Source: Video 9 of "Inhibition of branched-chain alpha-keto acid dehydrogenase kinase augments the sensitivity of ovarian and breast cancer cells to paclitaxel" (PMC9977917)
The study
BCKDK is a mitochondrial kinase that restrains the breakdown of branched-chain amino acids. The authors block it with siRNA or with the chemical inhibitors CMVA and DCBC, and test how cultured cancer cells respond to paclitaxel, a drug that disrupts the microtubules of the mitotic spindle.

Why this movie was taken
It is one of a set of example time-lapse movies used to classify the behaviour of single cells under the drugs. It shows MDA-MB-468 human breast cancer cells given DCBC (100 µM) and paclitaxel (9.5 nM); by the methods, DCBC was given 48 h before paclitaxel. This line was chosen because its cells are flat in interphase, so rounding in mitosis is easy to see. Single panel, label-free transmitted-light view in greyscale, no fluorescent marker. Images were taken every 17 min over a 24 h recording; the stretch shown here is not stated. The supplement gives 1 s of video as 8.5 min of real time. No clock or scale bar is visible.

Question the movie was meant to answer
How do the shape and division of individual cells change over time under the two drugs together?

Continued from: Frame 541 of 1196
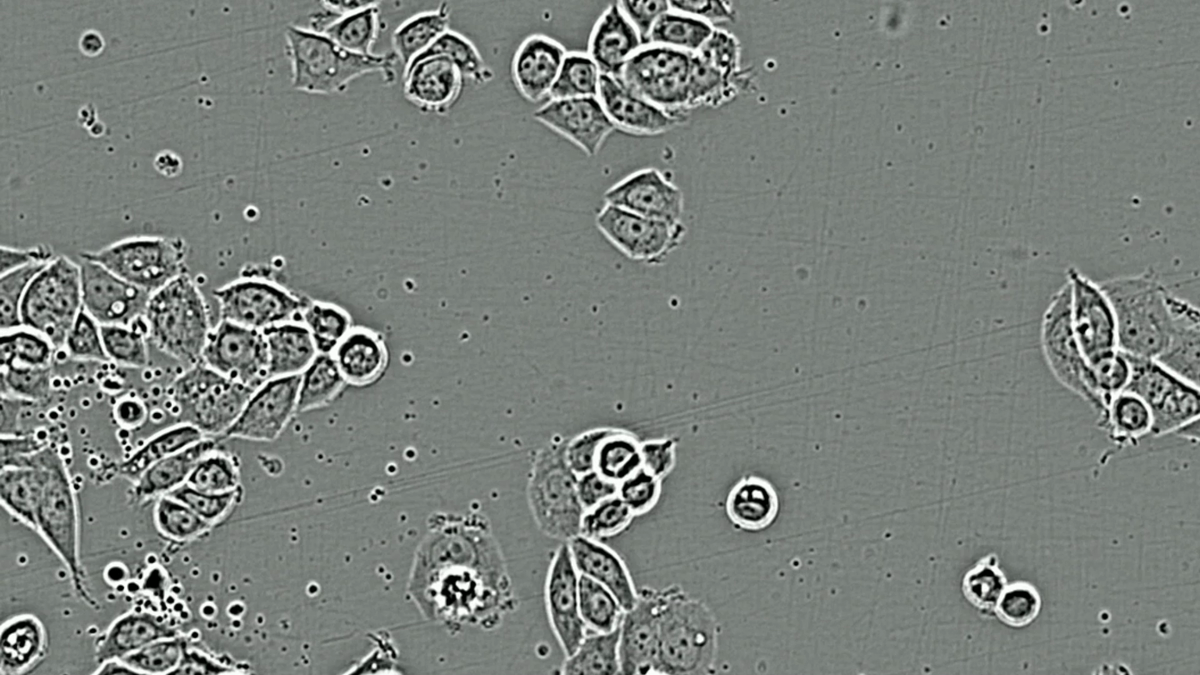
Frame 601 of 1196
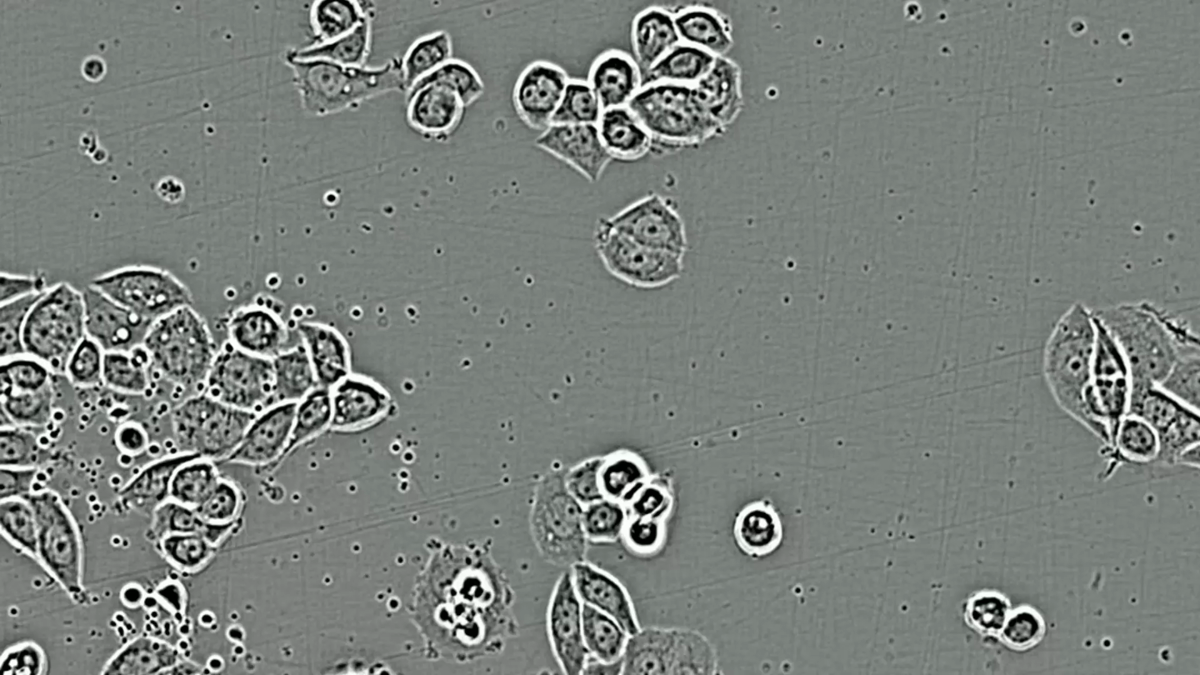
The marked cell has come out of its rounding without dividing. Its full bright rim has given way to a tapered body with a thin spread edge on its free side, and it remains a single cell with dark nucleolus-like spots. My previous note favoured mitotic entry; with no chromosome plate, furrow or second daughter seen, reversible cortical contraction and re-adhesion now fits better. Mitotic slippage, an exit without division, could end similarly, but no arrest was established.

Other attached cells are contracting: the long, domed cell at the island's upper right has become compact, and in the upper island a flat cell on the underside and the tall cell just above it have both rounded. Their nucleus-like interiors persist, so none is clearly mitotic. The doublet below that island has instead spread flatter.

In the central row, outer cells have tightened into bright spheres, suggesting further loss of adhesion. The ragged cluster below has resolved into fewer, larger round bodies, supporting late apoptosis, while the underlying cell stays spread. The isolated sphere keeps its size, so it has not begun to shrink as a dying cell would, and its fate stays open.

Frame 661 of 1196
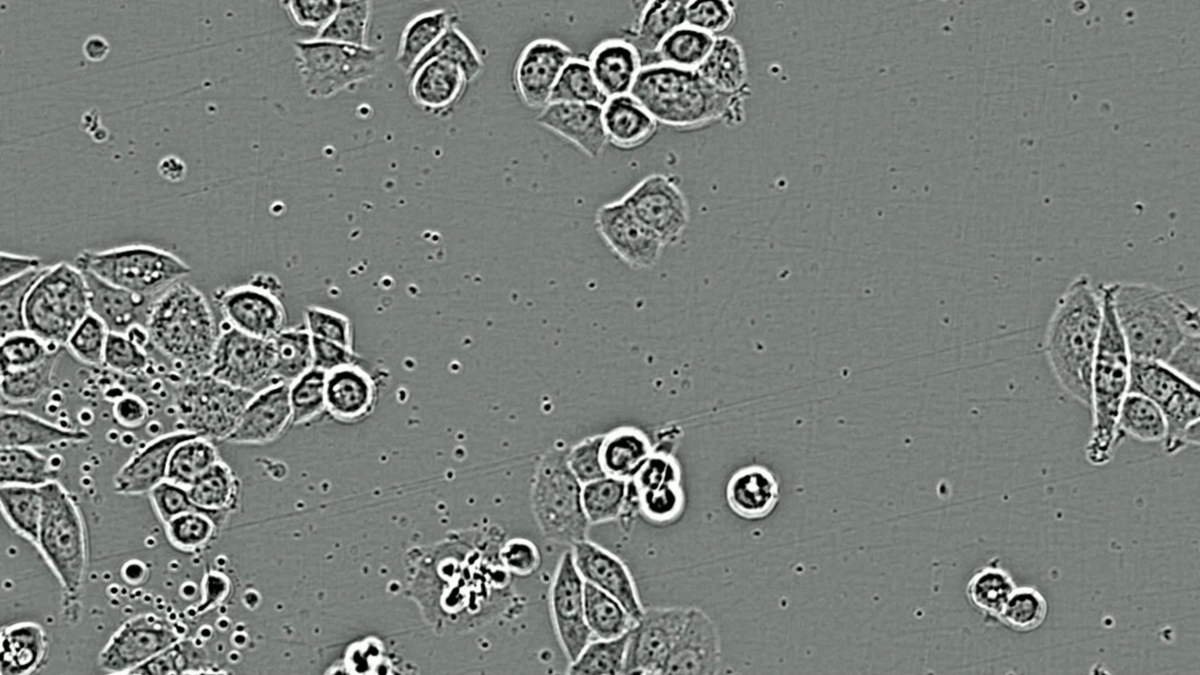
The marked cell has rounded up for the third time, giving up its tapered shape and thin spread edge for a near-sphere with a bright rim all round. A nucleus-like disc with dark spots persists, and no plate, furrow or second daughter shows. Having rounded and re-spread before, it probably cycles between cortical contraction and re-adhesion, which makes slippage from its last rounding less likely. True mitotic entry now remains possible; whether it stays round will help decide.

Elsewhere, adhesion is still being remodelled. In the right island, a narrow, domed cell has spread into a long spindle with a ragged foot, and the round cell beside it has flattened. The central row's two outer spheres press together, leaving frayed material at the edge. The two rounded cells of the upper island stay round, each with a nucleus-like centre.

The apoptotic cluster below is fragmenting further, with one body now at its margin. The flat cell beneath has become ragged and its nucleus is no longer clear, so its survival is less certain than I said. The isolated sphere keeps its size and its smooth outline.

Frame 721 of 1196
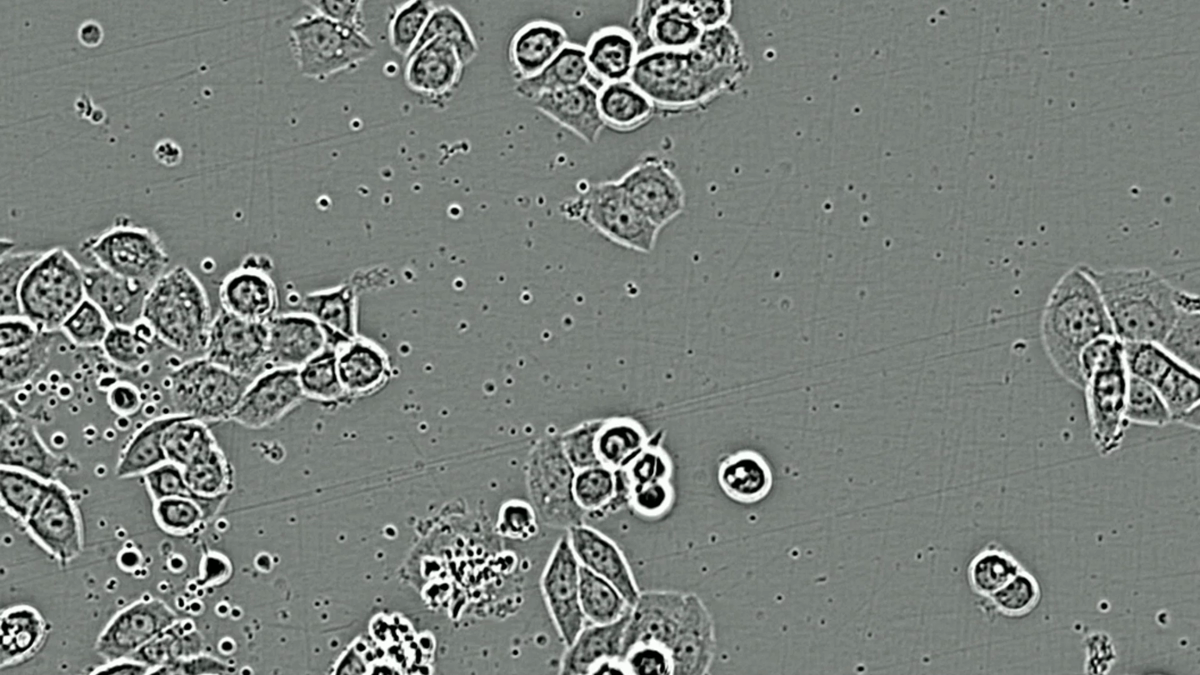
The marked cell stays domed and undivided, relaxing only where it meets its neighbour. That side is pressed flat, but its free side is still rounded and its footprint has hardly changed, while a spotted, nucleus-like interior persists. With no plate or furrow seen, cortical contraction with small adjustments of adhesion fits better than mitotic arrest, although short events between views could be missed.

The domed cell at the island's upper edge has instead rounded with a bright rim. Its interior is coarser, so mitotic entry is possible but unproven. Nearby, one cell extends a ragged process into free space, whereas the far-left cell has withdrawn its tail and the right island's spindle cell has shortened, so protrusion and retraction continue side by side.

Below the central island, the apoptotic cluster has broken into many fine bodies across the ragged flat cell, whose nucleus is hidden; it too may be dying. The right-hand pair now share a broad boundary without fragmenting, as living neighbours do. The isolated sphere remains unresolved.

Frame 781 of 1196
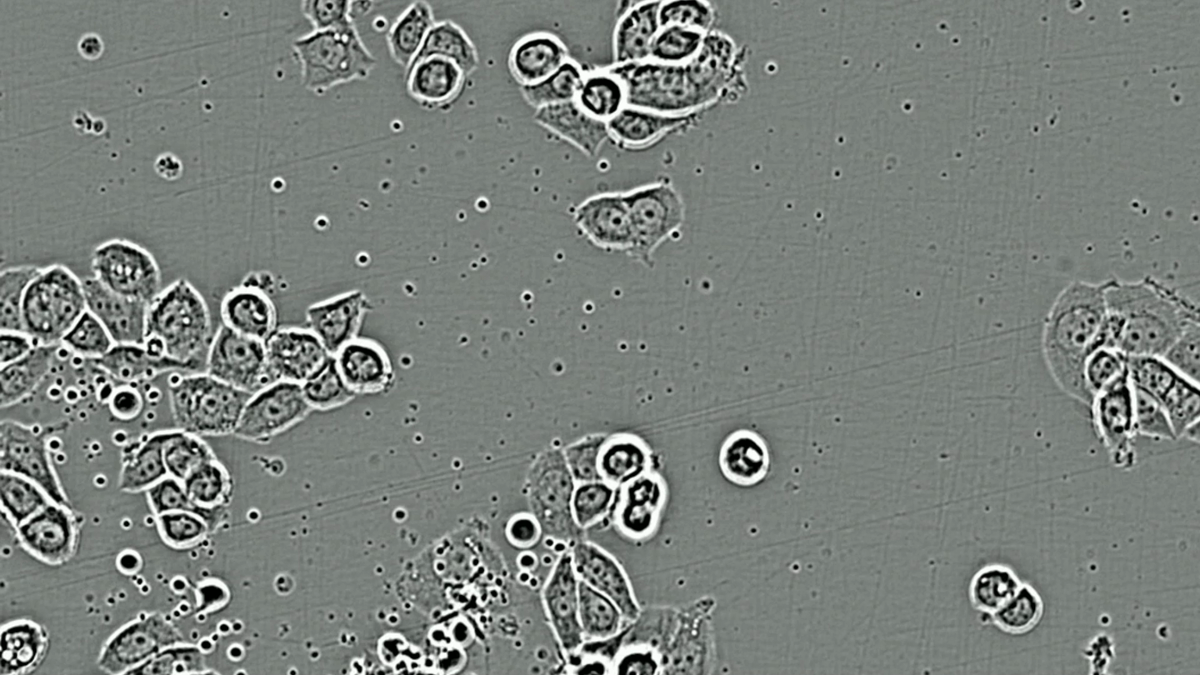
Reversible rounding now extends beyond the marked cell. A rounded cell under the upper island has re-spread into a low, tapered shape as a single cell, so its rounding probably reflected cortical contraction, although mitotic exit without division remains possible. Above it, a rounded neighbour has shifted inward and become smaller and denser, and the nucleus with nucleoli that it showed before is no longer recognisable. That fits breakdown of the nuclear envelope at mitotic entry, though early death could also hide a nucleus. The marked cell is again nearly spherical, undivided, with a spotted interior. The rounded cell on its island's upper edge has a thinner rim and a visible nucleus-like disc, weakening the case for mitosis.

Below the central island, apoptotic bodies have scattered and uncovered a flat cell that is still spread and has a nucleus-like area; I was too quick to suspect its death. The neighbouring heap is also breaking up. The central row's outer spheres now press into a dumbbell, but they were already two cells, so this is not cytokinesis. The isolated sphere's contents have gathered into fewer dense masses, making death somewhat more plausible.

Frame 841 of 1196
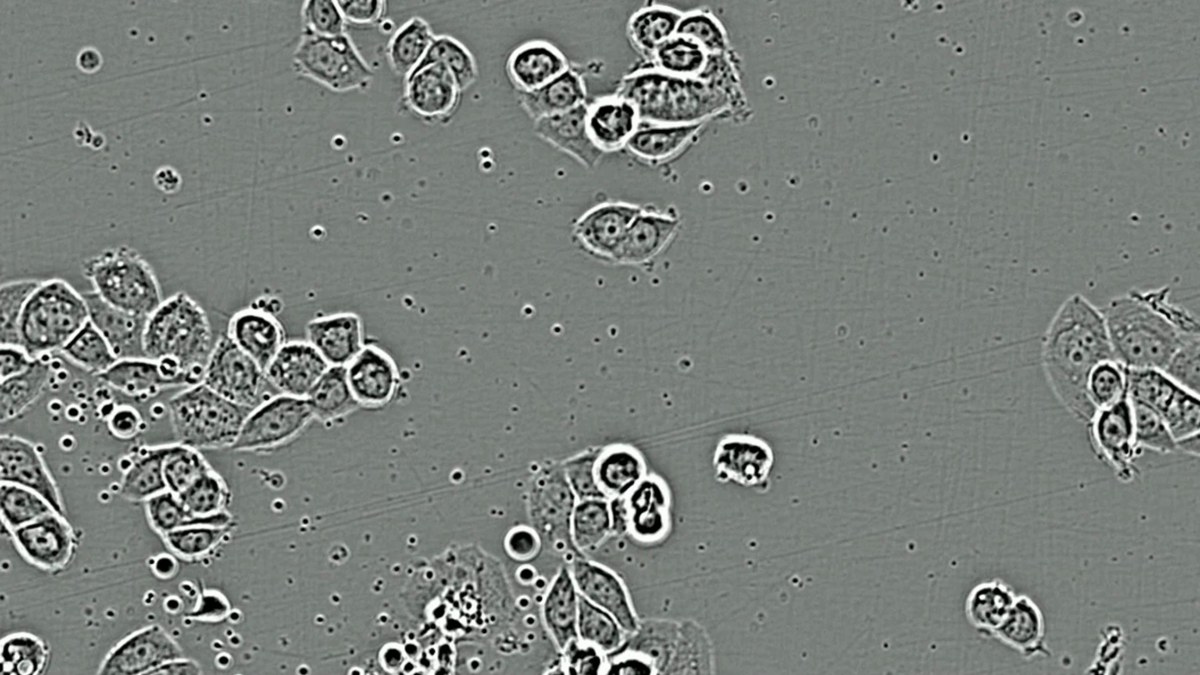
The isolated sphere is now probably dying. Its smooth outline has become ragged and angular around dense internal masses, which fits late blebbing and fragmentation by apoptosis better than a cell held in mitosis. Its whole history as a round cell leaves open whether it ever entered mitosis, so paclitaxel cannot be blamed directly.

Living cells continue to contract and re-adhere. The marked cell has wedged against its neighbours, its contact sides flattening again without division. The rounded cell on its island's upper edge has drawn a tapered base down between two neighbours, probably regaining adhesion, which further weakens mitosis. In the small cluster below, a rounded cell has flattened to show nucleoli, while a narrow cell beneath it, probably the thin flap seen earlier, has become distinct.

In the upper island, the dense cell has moved to the island's lower edge and its outline has become uneven. It keeps nearly the same size and still shows no nucleus, so mitosis with a blebbing surface and early death both remain open. In the right-hand pair, one cell stays rounded while its partner puts out a short process, so at least that partner is alive and adhering.

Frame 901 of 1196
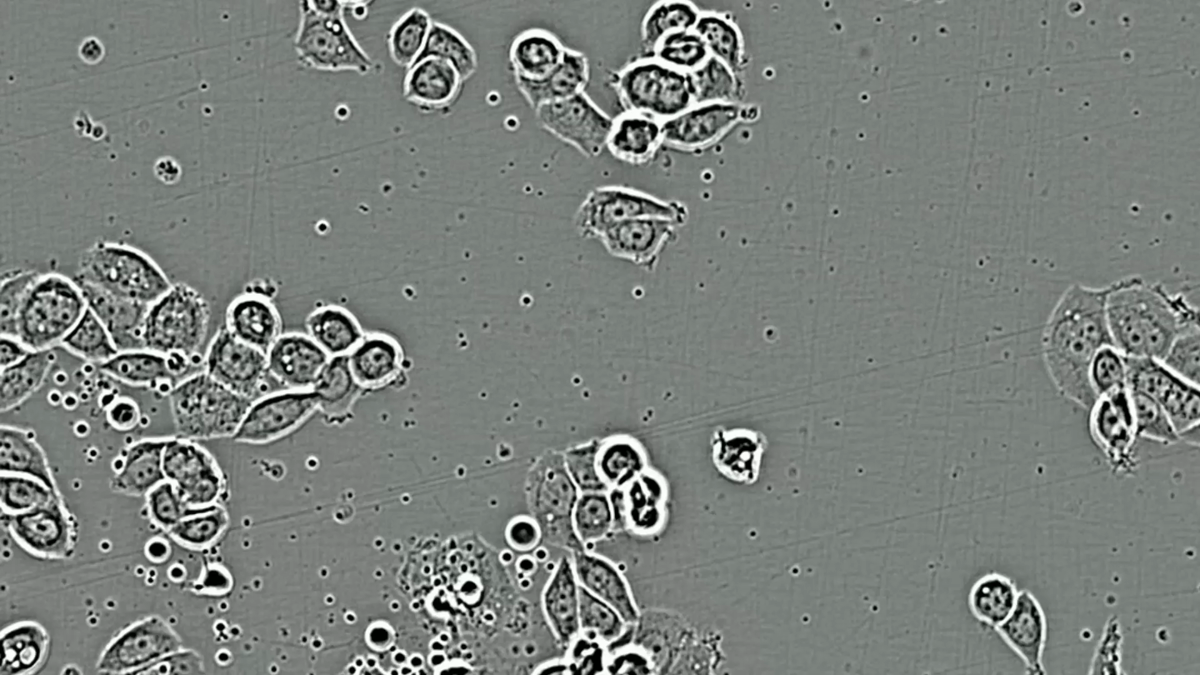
Another member of the marked cell's island corner has joined the cycle of contraction. Its upper neighbour, angular and spread before, has pulled into a dome with a bright rim, and the cell on the island's upper edge has lost its tapered base and is round again, so its re-adhesion did not last. Both keep nucleus-like interiors without a plate or furrow, which favours cortical contraction over mitosis. The cell between them and the marked cell instead pushes out a ragged foot, probably actin-driven. The marked cell remains domed and undivided.

In the right-hand pair, the partner has drawn out into a spindle with a clear oval nucleus, while the other stays a smooth sphere. Both therefore look like living cells, and since they appeared where one blebbing mass had been, they may be its daughters. In the upper island, the dense cell has now shown no nucleus for about half an hour. The isolated cell stays ragged and dense, supporting death. In the central row, the dumbbell has become lobed around several dark masses, possibly early apoptosis. The flat cell below is still spread as more debris clears from it, strengthening the case that it survived.

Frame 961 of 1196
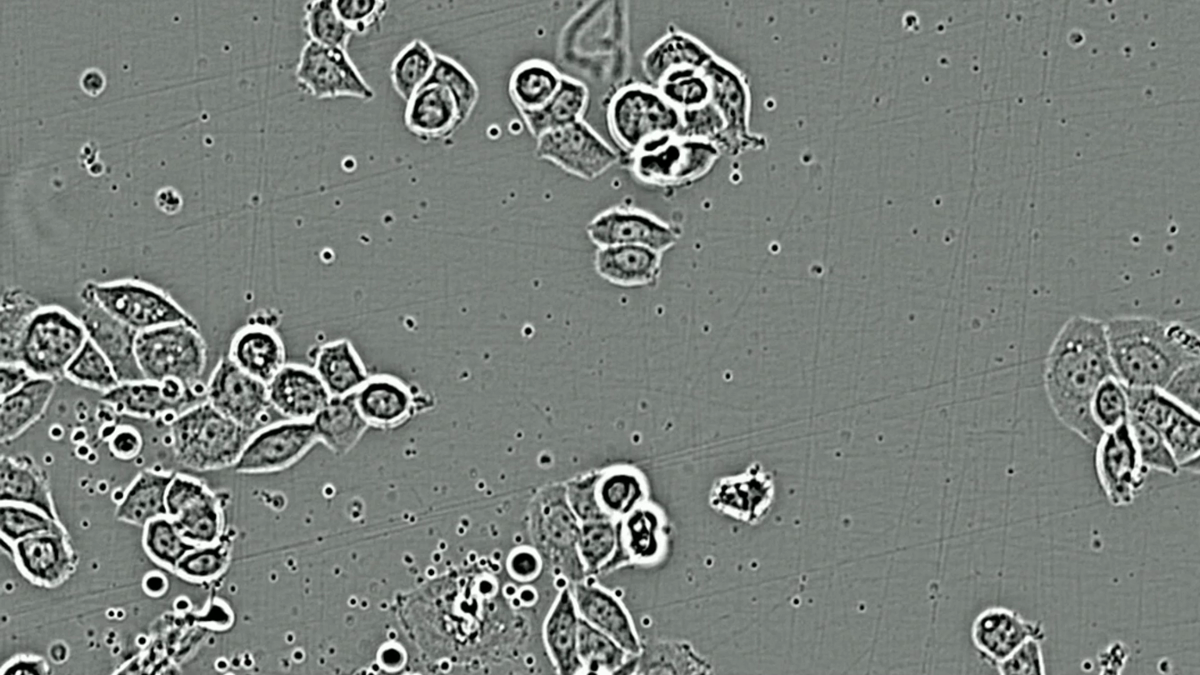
The marked cell is protruding again: still domed, undivided and nucleus-bearing, it has pushed a frayed tip into free space, probably by actin assembly. Its upper neighbour has gone from a dome to an angular, attached shape, so that rounding was brief and reversible, which fits contraction better than mitosis. The rounded cell on the island's upper edge has not re-spread, so its state stays open.

In the upper island, the dense cell at the lower edge now contains dark, compact masses and presses against its neighbour, which has withdrawn its tip. It has been round for about 1.7 h and without a visible nucleus for about 50 min, so condensed mitotic chromosomes are plausible. Early death, or overlap with the neighbour, could also darken it; no furrow shows. An outer cell there has stretched a long body down the island's side, while the doublet below has contracted its ragged margins.

The dumbbell in the central row has become smaller and less lobed without scattering fragments, weakening my apoptosis suggestion. The isolated dying cell has grown more jagged but remains together, so its breakup is slow.

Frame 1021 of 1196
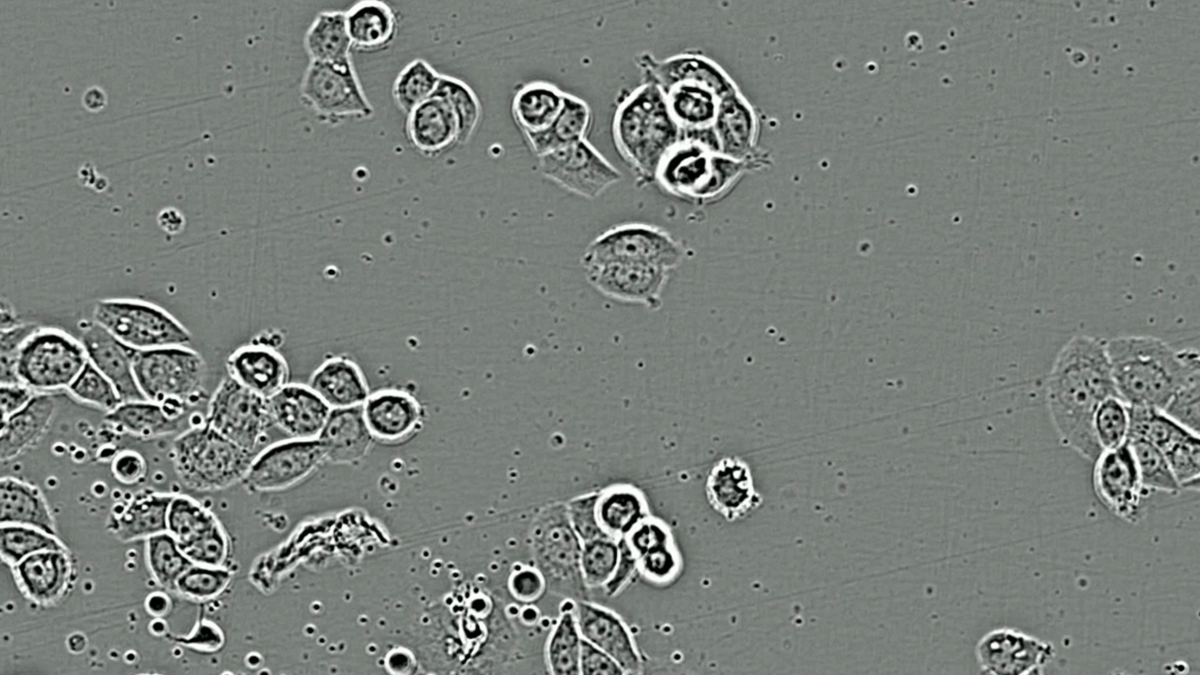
The marked cell has lost its frayed tip and is nearly spherical again, undivided, with a spotted, nucleus-like interior. Since it first rounded it has stayed compact for about 3 h, changing its edges and contacts but little of its footprint. Its upper neighbour has likewise returned from an angular shape to a dome, while the cell on the island's upper edge has spread a thin skirt and become slightly angular. A persistent nucleus favours sustained cortical contraction with shifting adhesion over mitotic arrest, which would normally dissolve the nucleus.

The doublet below the upper island has spread into a broad, flat pair. In that island the large round cell has flattened against its neighbours, whereas the lower cell keeps its dense masses without a furrow, so mitosis or early death remains possible.

The isolated dying cell has rounded into a compact, blebbed body, still without scattering. The ragged mass now lying below the left island is floating debris that came in from outside the view; remnants of the earlier dead heap stay where they were. In the central row, the dumbbell's deeper waist only separates two cells already present.

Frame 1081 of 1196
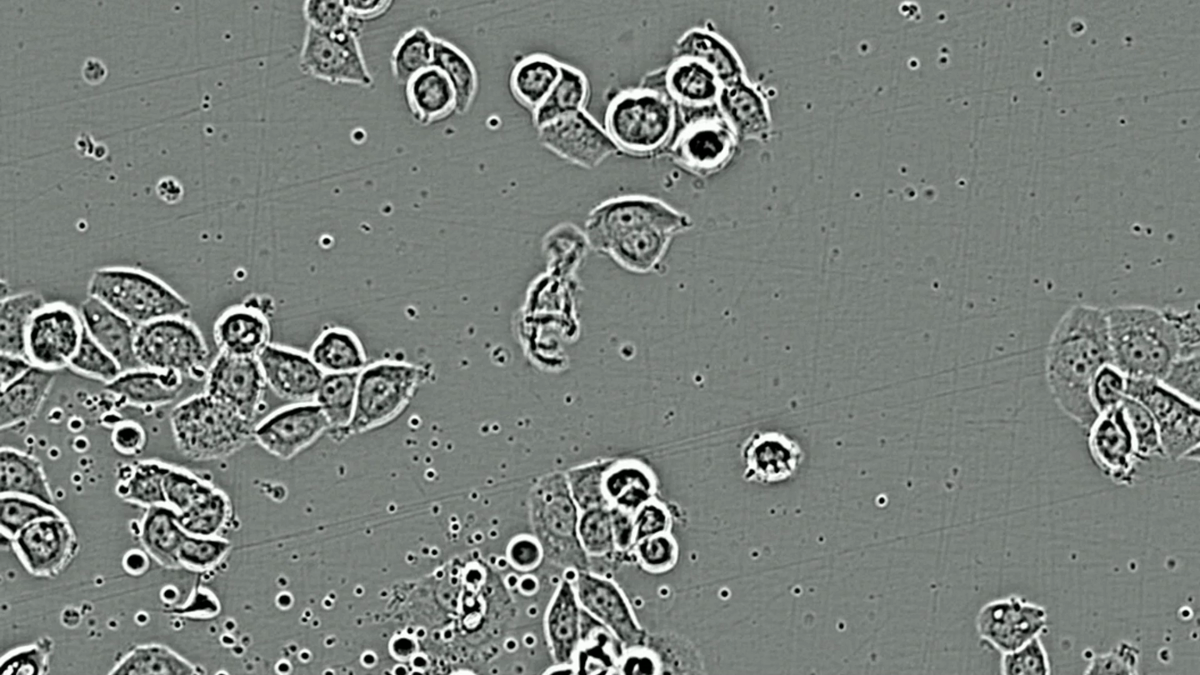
The marked cell has flattened as a single cell. Its body is angular, with a tapered tip in free space, and its footprint is about half as large again as before, the first real spreading since it rounded some 3.4 h earlier. It has therefore gone from rounded to flat without producing a daughter. Slippage out of mitosis would end this way, but a nucleus-like interior persisted through the rounded phase, so prolonged contraction followed by re-adhesion fits better.

Deeper in that island, a broad domed cell has rounded sharply, with a bright rim and coarser interior. This could be mitotic entry, but no chromosome plate shows. In the upper island, the large cell is spherical again, so its flattening was temporary. The lower cell has become rounder around a compact dark mass without a furrow; mitosis, perhaps delayed, or early death both remain possible.

The dumbbell has separated into its two existing cells. The isolated dying cell has slid sideways, still compact and blebbed. The floating debris has moved several cell lengths in one step, whereas attached cells have hardly shifted.

